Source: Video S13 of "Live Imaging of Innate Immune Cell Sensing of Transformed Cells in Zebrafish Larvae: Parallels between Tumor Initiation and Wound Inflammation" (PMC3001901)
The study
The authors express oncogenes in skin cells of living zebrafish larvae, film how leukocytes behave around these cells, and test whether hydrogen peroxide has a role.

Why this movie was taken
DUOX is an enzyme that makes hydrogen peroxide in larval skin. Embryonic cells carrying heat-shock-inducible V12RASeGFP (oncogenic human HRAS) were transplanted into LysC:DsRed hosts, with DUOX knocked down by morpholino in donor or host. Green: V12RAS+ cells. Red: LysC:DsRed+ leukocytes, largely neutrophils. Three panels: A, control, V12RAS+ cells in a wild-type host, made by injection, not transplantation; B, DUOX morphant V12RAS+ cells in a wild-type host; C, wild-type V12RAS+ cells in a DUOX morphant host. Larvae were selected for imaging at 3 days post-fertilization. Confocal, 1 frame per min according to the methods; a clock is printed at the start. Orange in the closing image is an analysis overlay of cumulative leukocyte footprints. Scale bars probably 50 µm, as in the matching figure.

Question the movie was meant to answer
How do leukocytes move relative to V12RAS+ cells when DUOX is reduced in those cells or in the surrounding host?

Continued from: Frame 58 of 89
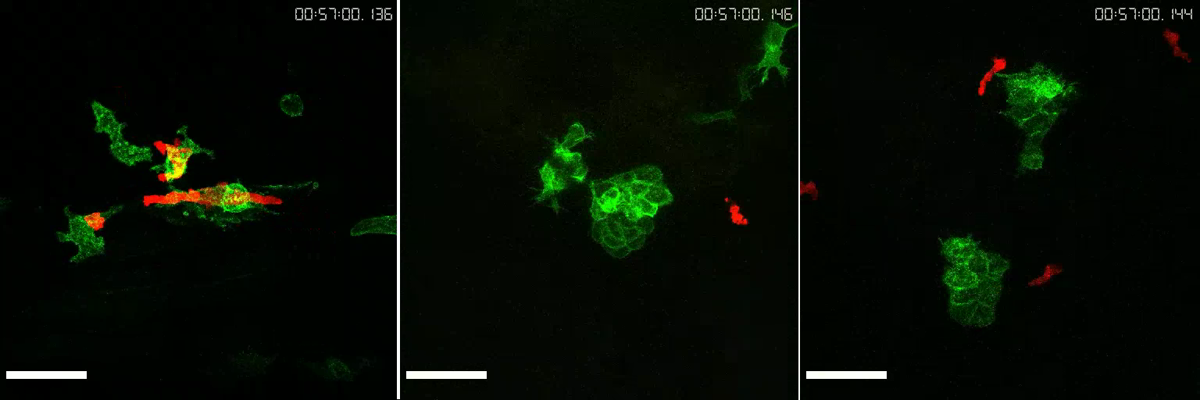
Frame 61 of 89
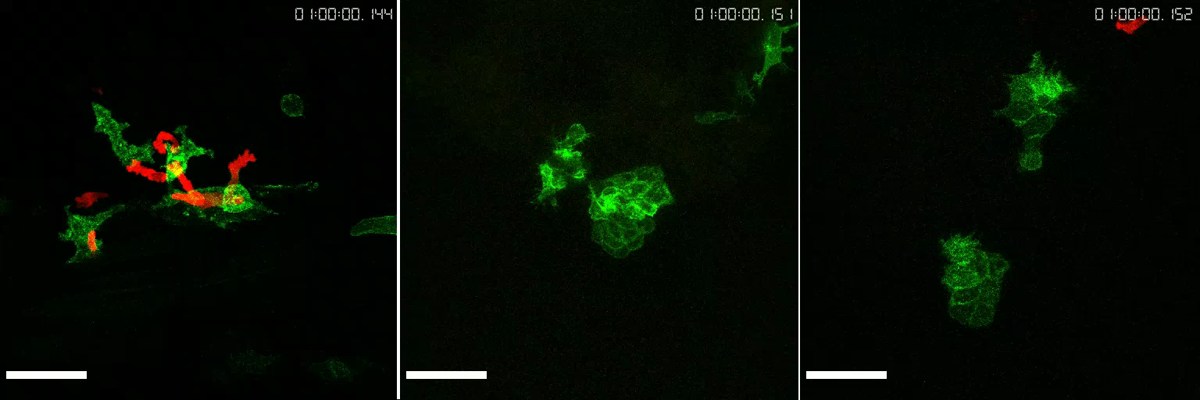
Control leukocytes loosen their crowd by fanning out between V12RAS+ cells while keeping hold of them. On the compact cell, one leukocyte pushes out at its top and curls back, while another extends from its lower tip and touches the neighbouring V12RAS+ cell within about two minutes. From the elongated cell, a small protrusion grows until it bridges to the compact cell in the last minute, and another leukocyte swaps its arm beside the process for a branched one into open skin, its rear still on the rounded part. The left cell's visitor slides down that cell's body, and a dim leukocyte appears beyond the elongated cell's end and moves toward the left cell. Several local cues may be competing, with contacts between leukocytes possibly adding to them.

Both DUOX-reduced panels lose visible leukocytes at V12RAS+ cells. The donor-morphant visitor breaks up and vanishes; in the host morphant, those near both clusters fade within two minutes, leaving one far off. They probably changed depth, so this supports weaker holding only modestly.

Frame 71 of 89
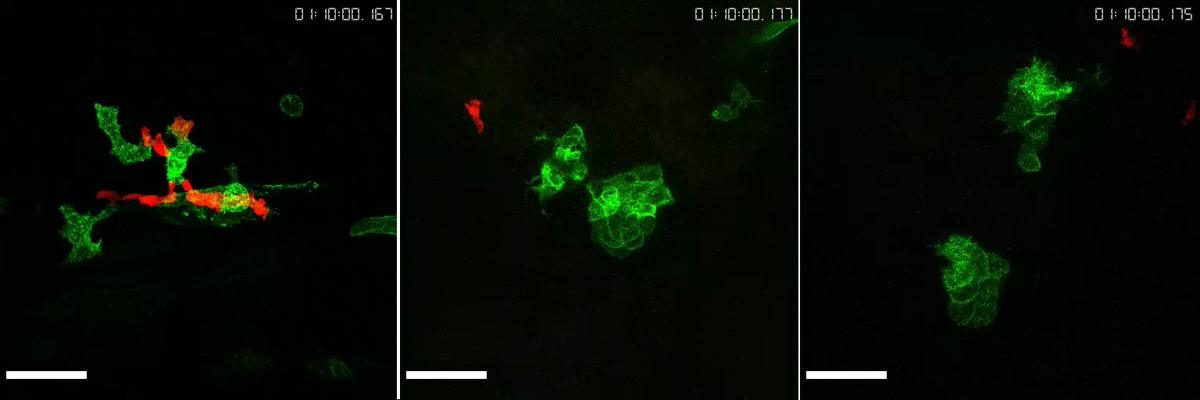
A control V12RAS+ cell itself responds or is pulled: the elongated cell raises a thin V12RASeGFP process, about 12–17 µm long, from its rounded part along the arm of the leukocyte reaching into open skin. Within about three minutes that leukocyte crosses to the compact cell's side arm, yet the forked process remains standing. It could be an active protrusion or membrane drawn out by the leaving leukocyte; similar tethers between V12RAS+ cells and leukocytes appear in another film of this study.

Control leukocytes also regather. One comes down the neighbouring V12RAS+ cell toward the compact cell, and another releases the left V12RAS+ cell and crawls into the crowd, while one leaves the compact cell's top and fades in open skin. LysC:DsRed signal covers the compact cell, then largely clears, leaving its V12RASeGFP outline intact, so this was contact or overlying rather than whole-cell uptake. Leukocytes fill the elongated cell's length and push past its rounded part. Local V12RAS+ cues and leukocyte-to-leukocyte signals could both sustain this.

With donor DUOX reduced, one leukocyte approaches below the large cluster and fades; another nears the spiky cell, stalls, then turns aside. In the DUOX-morphant host, leukocytes stay distant, while a speckled V12RASeGFP patch appears beyond the upper cluster's edge, perhaps a thin protrusion or shed fragments. Neither panel shows contact.

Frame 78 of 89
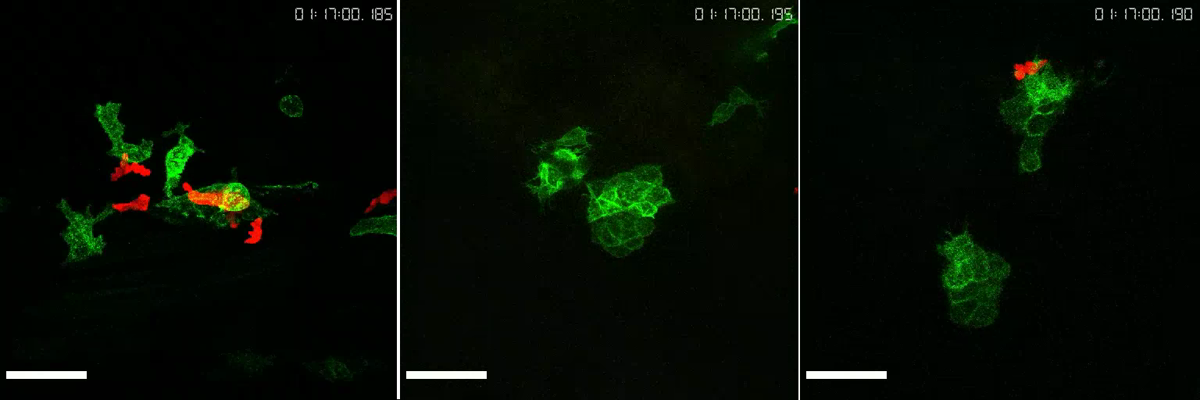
Control leukocytes loosen their crowd again, and the compact V12RAS+ cell ends without a visible visitor for the first time. The leukocyte on its top crawls down the cell to the lower tip within about four minutes and then onto the elongated cell, leaving the compact cell's V12RASeGFP outline intact. Another leaves the compact cell's side, crosses the neighbouring V12RAS+ cell and gathers at its lower edge. From the elongated cell's rounded end, one leukocyte branches into nearby skin while another reaches the distant V12RAS+ cell at roughly 25 µm per minute. The thin process on the rounded part loses its fork and dims with no leukocyte at its tip, as a relaxing tether would. LysC:DsRed signal over the elongated cell barely shifts, though overlapping leukocytes could hide exchange there, so strong holding and brisk traffic may coexist.

With donor DUOX reduced, the leukocyte near the spiky cell fades without contact. In the DUOX-morphant host, one approaches steadily at about 10 µm per minute, reaches the upper cluster's top and compacts there. This renewed directed approach tempers my last reading of weaker engagement; residual peroxide, other cues or chance remain possible.

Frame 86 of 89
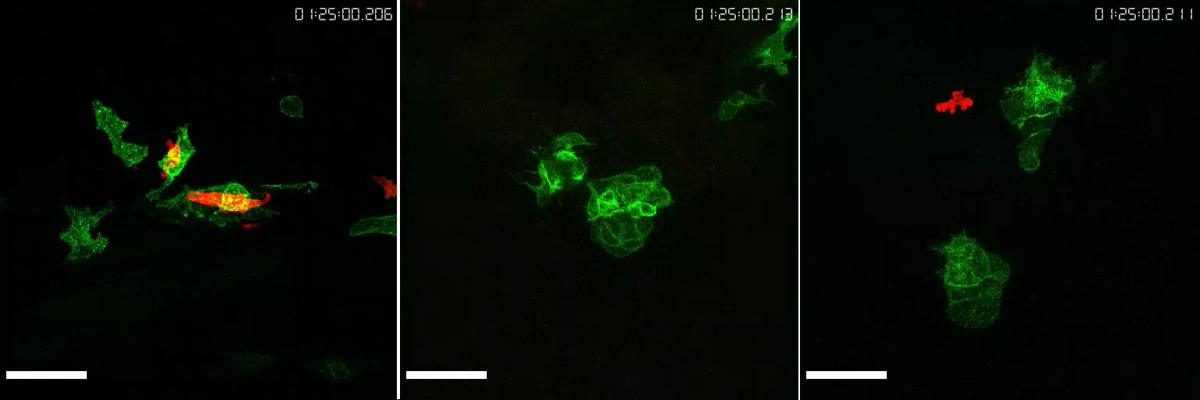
Control leukocytes fan out and then draw back onto two V12RAS+ cells. The signal lying over the elongated cell separates into probably two leukocytes: one extends onto the compact cell, ending its empty spell within minutes, while a dimmer one leaves past the rounded part and heads for the distant cell at about 12 µm per minute. The leukocyte in open skin curves back to the elongated cell, and those near the left and neighbouring V12RAS+ cells move inward too. By the end, the compact cell carries one compact visitor and LysC:DsRed signal lies along the elongated cell, while the left and neighbouring cells are bare. Repeated returns favour local cues from these two cells, though the leukocytes could be recruiting each other.

With donor DUOX reduced, one leukocyte appears briefly at the far margin and vanishes without contact. In the DUOX-morphant host, the upper cluster's visitor detaches after about five minutes of contact and crawls steadily away, branching as it goes. Approach without lasting hold again fits weaker retention, but the longer stays seen earlier make this only a tendency.

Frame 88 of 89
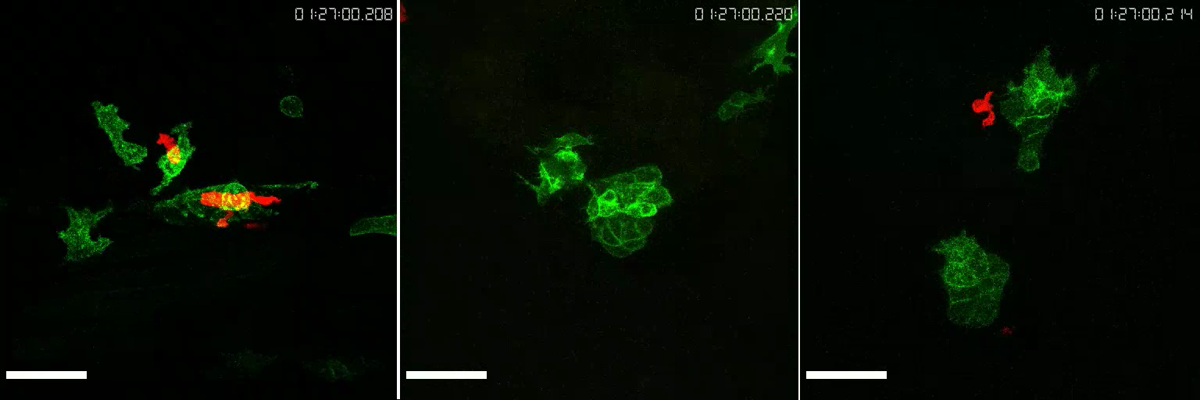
In the DUOX-morphant host, the leukocyte I described as crawling steadily away has turned back, so its departure was an excursion. It returns toward the upper cluster at about 9 µm per minute, first pulling its branches into one broad leading end, then splitting that into two arms that stop roughly 4 µm short of the cluster's edge. Forked fronts are common when actin-driven protrusions compete, so it may be sampling a shallow or short-range cue, though chance turning could look the same. A faint LysC:DsRed signal also appears by the lower cluster, perhaps another leukocyte entering focus. Weaker retention remains only a tendency here.

Control leukocytes keep their hold while probing outward. The compact cell's visitor pushes past its side without leaving, and on the elongated cell one end retracts, then re-extends as a small arm forms below. Holding is not universal, as the leukocyte beside the distant cell moves out of view.

With donor DUOX reduced, a leukocyte shows only at the far margin, and the V12RAS+ cells stay unvisited.

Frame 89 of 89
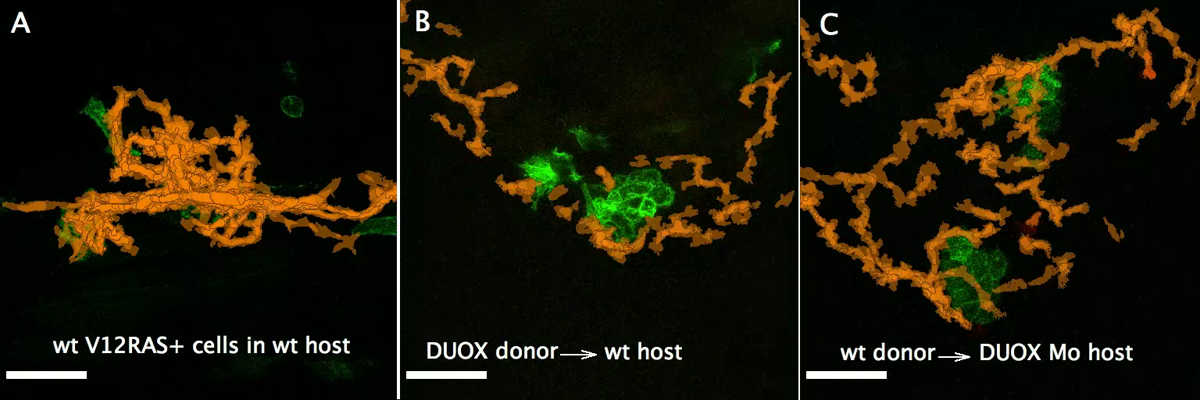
Summed over the whole recording, leukocytes in the control keep returning to the same V12RAS+ neighbourhood, while those in both DUOX-reduced panels leave paths they seldom retrace. This closing overlay adds no new moment. Control footprints pile up over the compact and elongated V12RAS+ cells and loop through the skin between them. They also form a dense straight band running past both ends of the group, which strengthens the tissue-track idea; leukocytes in other V12RAS larvae of this study, including inhibitor-treated ones, follow a similar straight line. The branching off it still favours local cues.

With donor DUOX reduced, few footprints accumulate, mostly skirting the large cluster. In the DUOX-morphant host, footprints cover almost as much area as in the control (about 6,400 against 6,800 µm²), so motility is intact, but they range widely and gather only modestly around both clusters.

Peroxide from both V12RAS+ cells and their neighbours could therefore support recruitment and holding, with residual peroxide or other cues allowing the remaining contacts. Footprints merge leukocyte number with dwell time, and the single examples, cluster sizes and injection-versus-transplantation difference limit the comparison.

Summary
V12RAS+ cells sit within larval skin patrolled by leukocytes. In wounds, epithelial DUOX makes hydrogen peroxide that helps draw inflammatory cells in (PMC3629559), and a similar cue may act here. In the control, leukocytes touch V12RAS+ cells throughout and pass between them within minutes. They crowd the compact and elongated cells by 28 min, converge from opposite sides at about 41–45 min, fan out around 60 min, regather by 70 min, and draw back again by 85 min. V12RASeGFP outlines survive repeated overlap, so these meetings look like contact rather than whole-cell uptake.

With donor DUOX reduced, visits are fewer: leukocytes hug the large cluster from about 28 min, the last one brushes its top at 50–51 min, and no lasting contact follows. In the DUOX-morphant host, leukocytes crawl briskly and reach both clusters. One follows the lower cluster for about 12 min at the start, one stays on the upper cluster from about 43 to 54 min, and another touches it at 75–80 min, but all move on. Both manipulations leave contact possible, with less accumulation.

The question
The movie answers partly. Leukocytes lie within about 3 µm of V12RAS+ cells in every control frame, but in only about a third of frames with donor DUOX reduced and two fifths with host DUOX reduced. Control leukocytes repeatedly return (frames 29, 50, 58, 86). Reducing DUOX in V12RAS+ cells leaves few, mostly edge-skirting visits; reducing it in the host leaves wide wandering with brief or moderate stays (frames 35, 55, 58, 78). The overlay in frame 89 shows that host-morphant leukocytes cover nearly as much skin as control ones without piling up. This fits peroxide from both sources aiding recruitment and holding. Contacts in frames 29, 50 and 55 rule out complete loss.

The movie does not measure peroxide, shows one example per condition, and compares injected cells with larger transplanted clusters. The control field also holds roughly four to nine times more LysC:DsRed signal, which could be recruitment or a different starting supply, and footprints cannot separate arrival from dwell time. In the study's eGFP-only control film, the few leukocytes that appear pass without contact.

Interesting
1. Control leukocytes share a straight route past the V12RAS+ group (frames 42–46, 89). Leukocytes in other V12RAS larvae of this study follow a similar line, even under a peroxide-blocking inhibitor, so some of the control's traffic may owe little to V12RAS+ cells and inflate apparent recruitment. I am fairly sure of the route but not its identity; the horizontal midline, where lateral-line organs lie (PMC3488297), is a guess. Label these structures and compare traffic in larvae without V12RAS+ cells.

2. Control leukocytes gather, disperse and regather (frames 46, 61, 71, 86). They may relay signals to one another, as in leukotriene B4-driven neutrophil swarming (PMC7372224), or follow fluctuating V12RAS+ cues. The pattern is clear, the relay speculative. Block leukotriene B4 signalling and image peroxide with HyPer, testing whether regathering follows peroxide or leukocyte density.

3. The control's elongated V12RAS+ cell raises a thin process, about 12–17 µm long, along a leukocyte's arm (frames 61–64); it stays after the leukocyte leaves, then thins (frames 64–76). This could be membrane pulled out by adhesion or an actin protrusion driven by oncogenic RAS. I am sure of the process and its timing, unsure of the mechanism. Image actin in V12RAS+ cells with and without leukocytes, and against an eGFP-RAS control.

